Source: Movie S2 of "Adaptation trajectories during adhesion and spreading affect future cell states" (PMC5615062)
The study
The authors seed human mesenchymal stem cells (hMSCs, from Lonza, used up to passage 6) on substrates with different physical properties: polyacrylamide (PAAm) gels coated with collagen or fibrin, and gels made of collagen or fibrin itself. They follow the cells over the first 24 h after seeding. Cells are seeded sparsely so that single cells can be observed.

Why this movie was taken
It is one of four live-imaging movies, one per substrate type. This one shows hMSCs on a fibrin-coated PAAm gel (PAAm-fb). The movie list does not give the gel stiffness; the study used medium (about 3 kPa) and stiff (about 23 kPa) coated gels, and this is probably the stiff one. Single panel, phase contrast, no fluorescent marker, so grey levels do not report any particular protein. One image every 2 min; the printed clock (hours:minutes) runs from 00:00 to 07:32. No scale bar is visible in the first and last frames, and the pixel size is not given.

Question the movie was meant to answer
How do the shape and the area of a cell change over time after seeding on this substrate?

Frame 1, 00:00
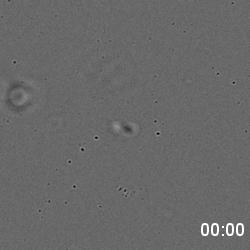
Human mesenchymal stem cells are contractile stromal cells that need anchorage, and here they are about to meet a fibrin film on an elastic polyacrylamide gel. Polyacrylamide itself gives integrins nothing to bind, so the coating supplies the ligand while the gel sets the resistance. In work on other adherent cells, integrins such as αvβ3 and α5β1 bind fibrin, cluster and recruit talin and vinculin. Actin polymerisation then pushes lamellipodia outward while myosin II pulls on the new adhesions. On a stiff support those adhesions tend to mature, and the cell flattens and later may polarise; on a soft one they tend to turn over. The movie asks how one cell's area and shape evolve as this balance of protrusion and contraction is set up.

At clock 00:00 no cell has visibly spread: the gel shows no flattened cell body, lamella or protrusion. The blurred, ringed round object near one edge is probably a rounded cell still above the focal plane, either settling or barely attached, though a single frame cannot prove it is a cell. The smaller two-lobed blur near the centre could be debris or another floating object. The field is thus nearly empty, as sparse seeding intends, so any cell that lands should spread without neighbour contact.

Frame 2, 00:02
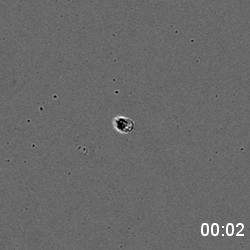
A single compact hMSC is now in focus near the gel plane, in the earliest stage of contact and not yet measurably spread. Its body is small, oval and granular with a bright halo, the phase signature of a thick, still rounded cell whose cortical actomyosin tension keeps it compact. The smooth rim on one side could be a bleb or a first small protrusion; one frame cannot tell.

The gel's surface specks have all shifted together while the cell stays near the centre, so the view was moved, perhaps to follow this cell. The central blur I thought might be debris was possibly this same cell out of focus. If so, it drifted several cell diameters over the gel in two minutes, far too fast for crawling, and was still unattached. Integrin engagement with fibrin is probably only now beginning. The ringed object has left the view, so its fate is unknown.

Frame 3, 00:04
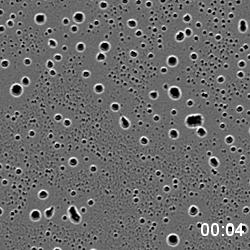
The stem cell cannot be followed over this interval, so nothing can be said about its attachment or area. The field is suddenly crowded with rounded, haloed objects of every size, and the gel's surface specks are gone. Hundreds of cells could not settle in two minutes from a sparse suspension, and cells from one culture would not grade continuously down to tiny dots. Clear zones around many of the larger objects, and the fused or teardrop shapes, suggest droplets that grow and merge, so this is probably condensation on a surface in the light path or a different focal plane. One teardrop lies near the cell's last position, but it is smaller, lacks the granular interior, and should not be read as the cell polarising.

This unstable viewing weakens my earlier inference that the cell drifted over the gel between 00:00 and 00:02: those two views may not show the same object. Spreading is best judged from when the cell reappears.

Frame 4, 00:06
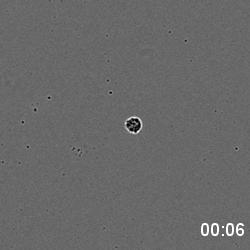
The hMSC is still rounded on the fibrin-coated gel, with cortical actomyosin tension probably outweighing any outward push from its first adhesions. A single granular, nearly circular body with a continuous bright halo is back in focus, and no flat, thin lamella extends beyond it. It is probably the cell seen at 00:02, now rounder and without the smooth rim, so that rim was a transient bleb, a tilt of a loose cell or a focus effect, not the start of sustained spreading.

Measured against the gel specks, it now lies about one body diameter from where it was at 00:02. A rounded MSC cannot crawl that far in four minutes, so the cell was probably still loose at 00:02 and was rolling or being carried over the fibrin. Integrins may now be binding beneath it without changing its outline, but one frame cannot show that it has stopped.

The slightly knobbly outline may reflect small blebs or folded membrane held in reserve for spreading. The crowd of objects has vanished, which supports an optical or focus problem at 00:04. This compact cell is a reasonable baseline for later area.

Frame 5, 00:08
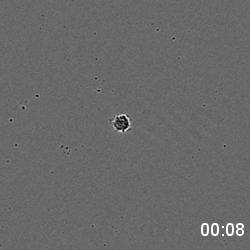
The stem cell now appears to be held on, or at least resting on, the fibrin-coated gel. The view jumped, but the cell and the surface specks shifted together by the same amount, so the cell did not measurably drift over the gel in two minutes. That fits early tethering by integrins, though a settled but unbound cell in still medium would look the same.

The cell body keeps nearly the same diameter, so spreading has not measurably begun, but its margin has changed. The smooth, continuous halo is now uneven and broken, with tiny dark points just outside it at several places around the edge. These may be the first filopodia or small blebs probing the fibrin, and their scatter around the rim would suggest no preferred direction yet. The specks also look slightly smeared, so focus or stage motion could roughen the edge too; the protrusions need to persist or extend to count as real.

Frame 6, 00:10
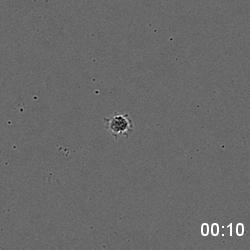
The hMSC is now probing the fibrin coating with thin protrusions on all sides, the first convincing sign that it is engaging the substrate. The dark points I was unsure about at 00:08 have become short spikes and small tabs, reaching up to roughly half a body radius beyond the halo. The specks look sharper now, so better focus may exaggerate the growth, but persistence over two frames argues against a focus artefact.

Their slender shape fits filopodia, probably driven by bundled actin, better than round blebs; some blunter ones could be tiny lamellipodia. In other spreading cells, integrins at such tips bind ligand and form anchor points between which lamellae later fill in.

The granular body keeps its size and roundness, so the cell is reaching out before it flattens. The spikes show no clear favoured direction, and the cell again shifts with the gel specks, strengthening the case for attachment.

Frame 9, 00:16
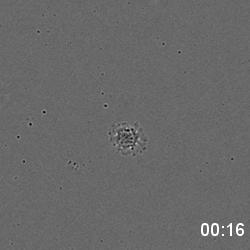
The hMSC has moved from probing to spreading: it pushes its margin outward over the fibrin on all sides while its thick body flattens. The separate spikes of 00:10 have been replaced by a broad, mottled skirt, and the footprint, skirt included, is now almost twice as wide as the compact body was. The bright halo breaks up at 00:14 and is nearly gone by 00:16, while the gel specks stay sharp, so the body is really thinning rather than drifting out of focus.

Growth leads slightly on one side at 00:12 and 00:14, then evens out, and the cell's centre holds its place relative to the specks. This is therefore nearly isotropic spreading without migration, and it confirms attachment. In other spreading cells, Arp2/3-driven actin networks fill in between early anchors, and folded membrane supplies the surface; that is probably happening here. The dark dots in the skirt could be filopodial tips, small ruffles or blebs.

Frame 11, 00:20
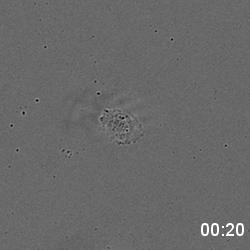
The hMSC is turning its patchy skirt into a joined sheet and flattening further, while its outline becomes slightly oval. By 00:18 a nearly continuous rim links the separate dark points. By 00:20 the halo and the sharp border of the thick body are gone, and granules lie across a low-contrast interior with a smoother, thin lamella on one side. This probably reflects branched actin filling the gaps between adhesions as the cytoplasm settles outward.

The footprint grows only modestly, mostly at two opposite ends, with little change across the short axis, so I would soften "nearly isotropic" for this interval. The body holds its place relative to the gel specks, so this is uneven spreading, not migration. The dark knobs persisting at one end may be ruffles, blebs or filopodial bases. A faint out-of-focus shadow crosses that side and could hide part of the edge, so the oval shape is not yet evidence of lasting polarity.

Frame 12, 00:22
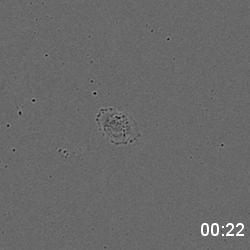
The hMSC has separated into two zones, a granular central body and a thin, nearly organelle-free lamella around much of it, while its overall footprint stays about the same. Measured against the gel specks, the margins barely move in these two minutes, so the change is internal reorganisation rather than area gain. In other spreading cells, a dense actin meshwork keeps organelles out of the lamella while the nucleus and vesicles stay central; that is probably the case here.

The lamella is no longer one-sided: a smooth band now also lies behind the end that carried dark knobs, and those knobs have become a beaded rim. The beads could be small ruffles or adhesion-linked edge folds. The opposite flank remains faint, either very thin or less active.

With the shadow gone, the slightly oval outline holds up as real, though still not polarity. The inner border I called lost at 00:20 is visible again, so that loss was probably partly optical.

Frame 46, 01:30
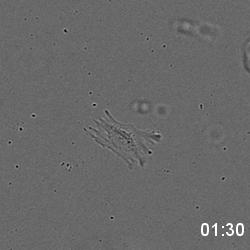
The hMSC has changed from an oval disc into a larger, elongated cell that is probably pulling against the fibrin at both ends. Relative to the gel specks, both ends have advanced: length is up by roughly 60% and area has about doubled. The mid-body has hardly widened, although the ends flare. The long axis follows the earlier oval to within about 10°. That early asymmetry, which I treated cautiously, therefore seems to have foreshadowed the lasting axis. The cell has no single front, so it is elongated rather than clearly polarised for migration.

The beaded rim persisted to about 01:00, with one flank already flattening inward by 00:38. It then gave way to finger-like tips joined by concave edges, with parallel ridges running between the ends. In other adherent cells, this shape arises when actomyosin bundles pull edges inward between firm adhesions. The ridges may be such bundles, but membrane folds could look similar. The tips still remodel: from 01:20 to 01:30 a dark, blunt lobe at one end thins while a neighbouring fan becomes more prominent, and a small process on the concave edge disappears. Adhesions there are probably being exchanged, not fixed.

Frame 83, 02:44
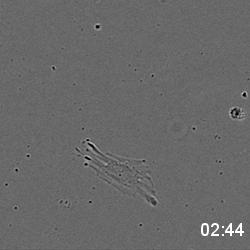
The hMSC has drawn its flared outline into a longer shape: it is about a third longer than at 01:30 but narrower across its ends, while the mid-body keeps its width and the area rises only by roughly a sixth. The ridges now lie more nearly parallel to the long axis, as expected if contractile actin bundles align between opposed adhesions.

The change comes from sorting of tips. Around 01:50 one end is a fan of several separate phase-dark fingers; by 02:22 these have been reduced mainly to two opposite corners. Those corners then behave oppositely. From 02:34 to 02:44 one extends steadily and broadens into a small pad, while the other shortens and its thick, dark tip shrinks to a dot. Probably the first gains adhesion and actin growth as the second loses its hold. The far end's dark tips also draw in slightly, a hint of polarity but not yet migration.

A granular body passes close by without visible contact. It covers one to three rounded-cell diameters every two minutes and looks smeared in some frames, so it is most probably drifting rather than crawling.

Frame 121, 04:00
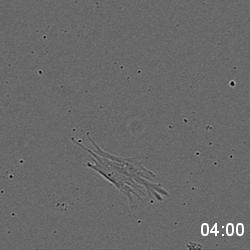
The hMSC now mostly redistributes its adhesions, with little net growth. It is only about a seventh longer than at 02:44 and similarly broad, and most of its apparent turn matches a small rotation of the gel specks, so the long axis is largely maintained.

In between, its shape swings widely. Around 03:12 to 03:24 the end that carried the pad splits into two divergent arms: one thin and far-reaching, one ending in a dark bulb on a narrow stalk. The long arm is withdrawn by about 03:40. Meanwhile the opposite end gathers into one thick, dark pad, which then breaks up into a forked tip and two slender processes by about 03:48.

From 03:50 to 04:00 two dark lobes at the first end advance over the gel while a finger beside them falls back. At the other end the forked tip holds until about 03:54, then withdraws by roughly a seventh of the cell's length, although the slender processes stay extended. Probably one adhesion released under actomyosin tension while its neighbours held.

The cell's centre has shifted by about a tenth of its length toward the lobed end, a hint of polarity. Fine processes also fringe one formerly smooth flank, so protrusion is not confined to the ends.

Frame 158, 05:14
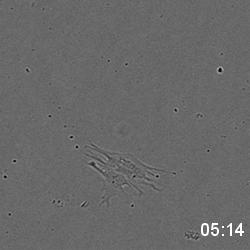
The hMSC is shortening and re-aiming its long axis by exchanging adhesions at both ends, while its body stays almost in place. It is roughly a fifth shorter tip to tip than at 04:00, and its axis has turned by a few degrees more than the small rotation of the gel specks explains.

Most of the shortening is at the rear. The slender processes hold until about 04:24, then withdraw by 04:30 and recover little, probably because their adhesions released under actomyosin tension. The cell's centre moves by only a few hundredths of its length, so rear release has not been converted into migration. On one flank a process also reaches far sideways around 04:18 and is drawn in by about 04:40.

The leading tips turn over too. The two dark lobes of 04:00 are replaced by a single tapered process by 04:18. A new set of dark lobes is present by 05:00, and between 05:04 and 05:14 these shrink one after another into dots or thin processes. A slender tip beside them now reaches past the former edge and holds its place, as if anchored. Thick ruffles or retraction bulbs flattening could explain the loss of the lobes. A faint branched extension has emerged from the flank, so the cell is still exploring sideways.

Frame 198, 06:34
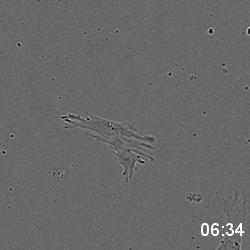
The hMSC has shifted its reach back to the end that had withdrawn, so the bias toward the other end at 05:14 was temporary. Relative to the gel specks, that end now extends about a fifth of a cell length farther out, while the formerly advanced tip has fallen back. Overall length is only slightly greater than at 05:14, so this is redistribution of adhesions more than sustained growth.

The lower flank keeps making and losing arms. A long process stands out from it at about 05:26 to 05:42 and is gone by 05:50. A thick, dark process then forms near the same end by about 06:22, holds its position until 06:28, and retracts by roughly a quarter of the cell's length in six minutes. Its adhesion probably gave way under actomyosin tension. Meanwhile a neighbouring corner advances and broadens, and a forked process grows from the lower flank. The cell is again roughly three-pointed, with a concave edge between the fork and the far end, as expected when tension is shared among several anchors.

A second spread cell, thin and striated, is now in view, partly because the field shifted and probably also because its own margin is advancing. No contact is visible.

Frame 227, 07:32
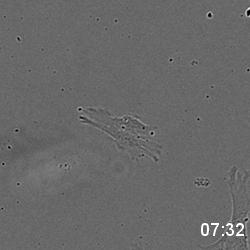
The hMSC is losing anchors faster than it replaces them, so it draws into a more compact, slanted shape with roughly a sixth less area than at 06:34. The lower fork was withdrawn by about 06:50, leaving that three-pointed outline short-lived.

The opposite end goes through a full cycle of reach and failure. It draws in by about 06:44, sends out a thick, phase-dark process again by 07:02, and holds it until about 07:14. The tip then slides steadily back over the gel. By 07:22 it has rounded into a bright-edged bead on a thin strand, and by 07:32 it is smaller and close to the body. This is probably a process whose adhesion slipped, its tip rounding up as tension pulled it in. The cell edge advances a little to meet it, so this end is both recovering and protruding.

The other end loses hold in sequence: its upper tip retracts first, then the middle one shortens and ends as a haloed knob, as expected when actomyosin pulls in a released process. The lower corner draws in only slightly.

The neighbour remains separate, and its front has moved forward over the gel. For our cell, early area gain has given way to fluctuating shape without sustained expansion or a stable front.

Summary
An adherent stem cell spreads when integrins capture ligand, actin polymerisation pushes the margin outward, and actomyosin pulls on the resulting adhesions. None of these molecules is labelled here, so their roles are inferred. A rounded hMSC still moved about a body diameter over the gel between 00:02 and 00:06, stopped, probed the fibrin coating with thin spikes (00:08–00:10), then spread outward while its body flattened (00:12–00:20). By 00:22 a thin lamella surrounded a granular centre. By 01:30 the beaded rim had become finger-like tips with concave edges and lengthwise ridges, as expected if contractile bundles pull between opposed anchors. It lengthened further to 02:44 and only slightly more by 04:00. Throughout the later hours, arms advanced and withdrew at both ends and on one flank: the cell had shortened by 05:14, was three-pointed at 06:34, and was drawing in at 07:32. Between 04:00 and 07:32 its centre moved over the gel by only about a tenth of a cell length, so this was mainly adhesion turnover in place, not migration.

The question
The movie answers this partly. From hand-traced outlines, area rises a little over fourfold between the round cell of 00:08 and the oval of 00:22, to about eightfold by 01:30, and then levels off at roughly nine- to tenfold from 02:44, ending somewhat lower at 07:32. A fast and then a slow phase is also reported for other spreading cells (PMC6310885). Length over width goes from about 1 to 1.5 at 00:22, 1.9 at 01:30 and nearly 3 by 02:44, then fluctuates between about 2.5 and 3. Most area gain thus comes before most of the elongation. The limits are one cell, no scale, faint edges, a halo that blurs the starting area, and no data after 07:32. In the companion movies, the cell on collagen-coated PAAm stays nearly as wide as long to 04:00, and on a fibrin gel some cells are still rounded at about 04:00 while others extend long thin processes. So few cells cannot separate coating, stiffness and cell-to-cell variation.

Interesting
First, the slight oval of 00:22 predicts the later long axis. The gel turns in the view by about 15° by 04:00 and 26° by 07:32; corrected for that, the axis stays within roughly 10° to 04:00, then turns by about another 10° by 07:32. Early adhesions may set polarity, or this may be chance; confidence is low to moderate. Compare early and late axes in many cells, with and without myosin inhibition.

Second, several tips are thick and phase-dark before or during withdrawal (04:00, 06:34, 07:14–07:32), but advancing tips can be dark too (02:44, 07:02), so darkness alone does not predict failure. Anchors may fail under tension, through integrin release, fibrin detachment or fibrinolysis. Retraction is clear; its cause is not. Image paxillin with labelled fibrin and traction forces, adding aprotinin to block plasmin.

Third, a granular body near the neighbour holds its place on the gel from about 03:00 to 07:32 without spreading. It could be a dying cell, a cell that failed to spread, or an aggregate; confidence in its identity is low. Viability and nuclear dyes would tell.

